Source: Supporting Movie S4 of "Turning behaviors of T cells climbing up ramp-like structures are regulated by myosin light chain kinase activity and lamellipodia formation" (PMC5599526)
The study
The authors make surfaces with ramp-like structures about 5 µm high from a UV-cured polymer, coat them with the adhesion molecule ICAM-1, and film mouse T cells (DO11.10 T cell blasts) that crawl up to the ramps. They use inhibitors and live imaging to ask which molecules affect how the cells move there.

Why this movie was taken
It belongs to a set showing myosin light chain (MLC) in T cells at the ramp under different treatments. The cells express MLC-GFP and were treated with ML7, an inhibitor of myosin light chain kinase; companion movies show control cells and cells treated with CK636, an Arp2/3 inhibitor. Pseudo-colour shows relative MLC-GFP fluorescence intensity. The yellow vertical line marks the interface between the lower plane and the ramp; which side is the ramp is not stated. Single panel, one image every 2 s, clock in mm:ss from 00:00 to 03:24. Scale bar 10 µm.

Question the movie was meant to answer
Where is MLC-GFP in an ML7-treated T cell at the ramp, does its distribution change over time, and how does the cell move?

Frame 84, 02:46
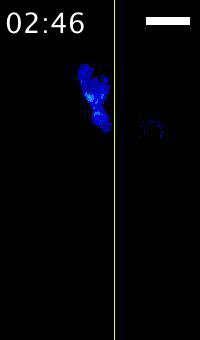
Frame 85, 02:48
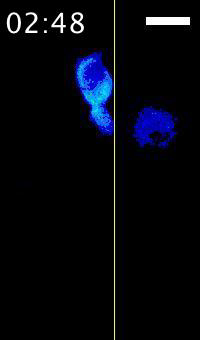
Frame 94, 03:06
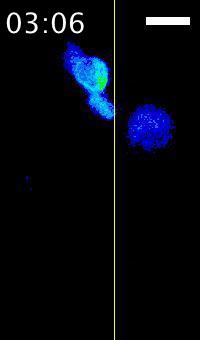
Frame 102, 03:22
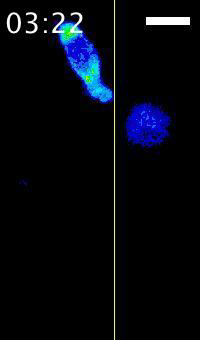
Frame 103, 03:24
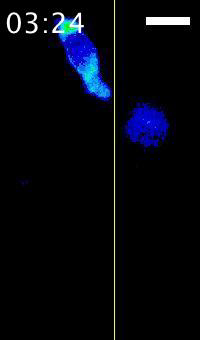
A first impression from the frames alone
A protrusion that starts MLC-poor fills with MLC-GFP within about 10 s and keeps advancing under the cap. Seen: at 03:06 the new lobe is the dimmest part of the cell. By 03:12 its tip is bright, and at 03:22–03:24 it holds the strongest MLC peak in the cell while the front still moves at roughly 20 µm/min. The neighbour does not brighten in parallel, so flicker does not explain it. Known: myosin II in crawling T cells usually favours the rear. Inference: two explanations compete, a bleb re-covering its membrane with actomyosin cortex (MLC-poor at birth, MLC-rich seconds later) and myosin gathering behind branched actin. ML7 might favour MLC that arrives but is little phosphorylated, so it does not pull the front back. The last frames overlap the clock text, so exact peak values there are unsafe.

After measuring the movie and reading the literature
New T cell front fills with myosin
In one film of one drug-treated T cell, a newly pushed-out front starts with little myosin signal, reaches the level of the cell's tail within about 6 seconds and passes it by 8 to 10 seconds, and is not pulled back in the few seconds that remain.

The cause cannot be decided here: there is one event, in one cell, in the one ML7 movie, and no volume, membrane, actin or phospho-MLC marker.

The event itself is real. At 03:00-03:02 a dim, pointed flap appears beside the old rounded front. It grows at about 30 um/min while MLC-poor, with its tip at half the tail level at 03:04-03:06. The tip matches the tail at 03:12, passes it by 03:14-03:16, and ends 1.8 times higher in display rank. The front nearly pauses at 03:10-03:14, as MLC arrives, then advances again; the mean from 03:06 is 20 um/min. The neighbour does not follow: tip/neighbour rises from 0.9 to 3.8 while tail/neighbour stays at 2.0-2.5. The cap is visible below the clock in frames 96-100, but the last four tips are partly hidden. A second colour mapping gives the same rise.

I favour filling: the lobe begins thin and cytoplasm crowds in ahead of a dim oval, probably the nucleus (55%). The whole cell moves forward at constant length from 03:08, and the tip is slightly wider than the tail where both can be measured, so thickness could explain much of the signal. Against pure filling, the lobe has its own maximum at 03:08, separated from the body by a dip, and earlier crescents in this cell never exceeded the rear (0 of 14 sampled full-length frames).

A bleb fits the sequence of fast MLC-poor growth, pause and renewed advance, and a small bump at the lobe base at 03:02 could be old cortex; but the lobe starts pointed and no clear rim remains at 03:04-03:06. Myosin behind an actin-driven flap is also possible. An unexplained brightening of the whole view at 02:46-02:48 keeps focus in play.

That ML7 leaves MLC present but not pulling is untested, and the near-pause counts against it. None of the three other MLC-GFP movies shows a front cap above the rear; a weak tip brightening under CK636 coincides with a brightening neighbour.

The paper calls MLC uniform in 29 of 40 ML7 cells, citing this movie; Fig 5D seems to stop just before the lobe. Front myosin enrichment is known in dendritic cells, with slowing, and cortex reformation late in bleb growth is standard. What is left as new is one example with its timing. The next test is MLC-GFP with a volume dye and a membrane or F-actin marker under ML7.

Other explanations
1) Bleb with cortical myosin reassembly, about 20%. Seen for: fastest advance while MLC-poor; near-pause at 03:10-03:14 as MLC arrives, then advance; a small bump at the lobe base at 03:02 (2.4 to 2.9) could be old cortex. Against: lobe starts pointed, not round; no clear rim at 03:04-03:06; signal fills the tip rather than outlining it. The old front arc fades before the lobe (2.72 at 02:54 to 1.40 at 03:00), but the neighbour dims too (1.44 to 0.96). Missing test: membrane plus F-actin.
2) Myosin gathering behind an actin-driven flap, about 15%. For: thin flap first, MLC peak behind a dim outermost rim. Against: the rim could be blur; no actin channel.
3) Focus or tilt on the uneven surface, about 10%. For: the view change at 02:46-02:48; which side is the ramp is not stated. Against: neighbour and tail stay level during the event. Missing test: z-stack.
4) Clock text, flicker or bleaching, under 2%: frames 96-100 are text-free and the neighbour ratio rises.
5) ML7 lets unphosphorylated MLC arrive without pulling: untested. It is an add-on to 1 or 2, and the near-pause at MLC arrival speaks against it.

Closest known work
Nearest opened: PMC4491822 (keyword passages), myosin IIA-GFP transiently enriched at the front of migrating dendritic cells. Same: leukocyte, front enrichment that breaks the back-to-front gradient. Differs: dendritic cells, over minutes, with front contraction and slowing. Here the rise takes seconds; there is a brief near-pause as MLC arrives, then advance.
PMC9337749 (keyword passages): bleb review; growth over tens of seconds, actomyosin cortex reforms towards the end of expansion and can drive retraction or a consecutive bleb; intermittently blebbing cells have actin and myosin at the front. Same order of events. It also says leukocytes with myosin inhibited form mainly polymerisation-driven protrusions, which is against a bleb here.
PMC7028084 (keyword passages): Arp3-low T cells make leading-edge blebs of about 3 um. No MLC filling in the passages read.
PMC9367404 (abstract only): MLC20 at lamellipodial edges in smooth muscle cells.
PMC2064524 (bleb cortex reassembly): tried, not available.
Left as new: one instance in an ML7-treated T cell, with its timing.

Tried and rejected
Clock overlay (cap seen below digits, frames 96-100); whole-field flicker (neighbour ratio); duplicated frames (no near-zero frame difference). Exact 16-colour inversion rejected for large residuals. Automatic segmentation of the early movie often split the cell, so only full-length frames were used. The automatic front-to-rear profile in S2/S3 often merged the yellow line with the cell and was dropped; those movies were judged by eye, so absence there is weak evidence. The earlier version of this report said the tip was not wider than the tail; a check shows it slightly wider in frames 97-100, and this is corrected.

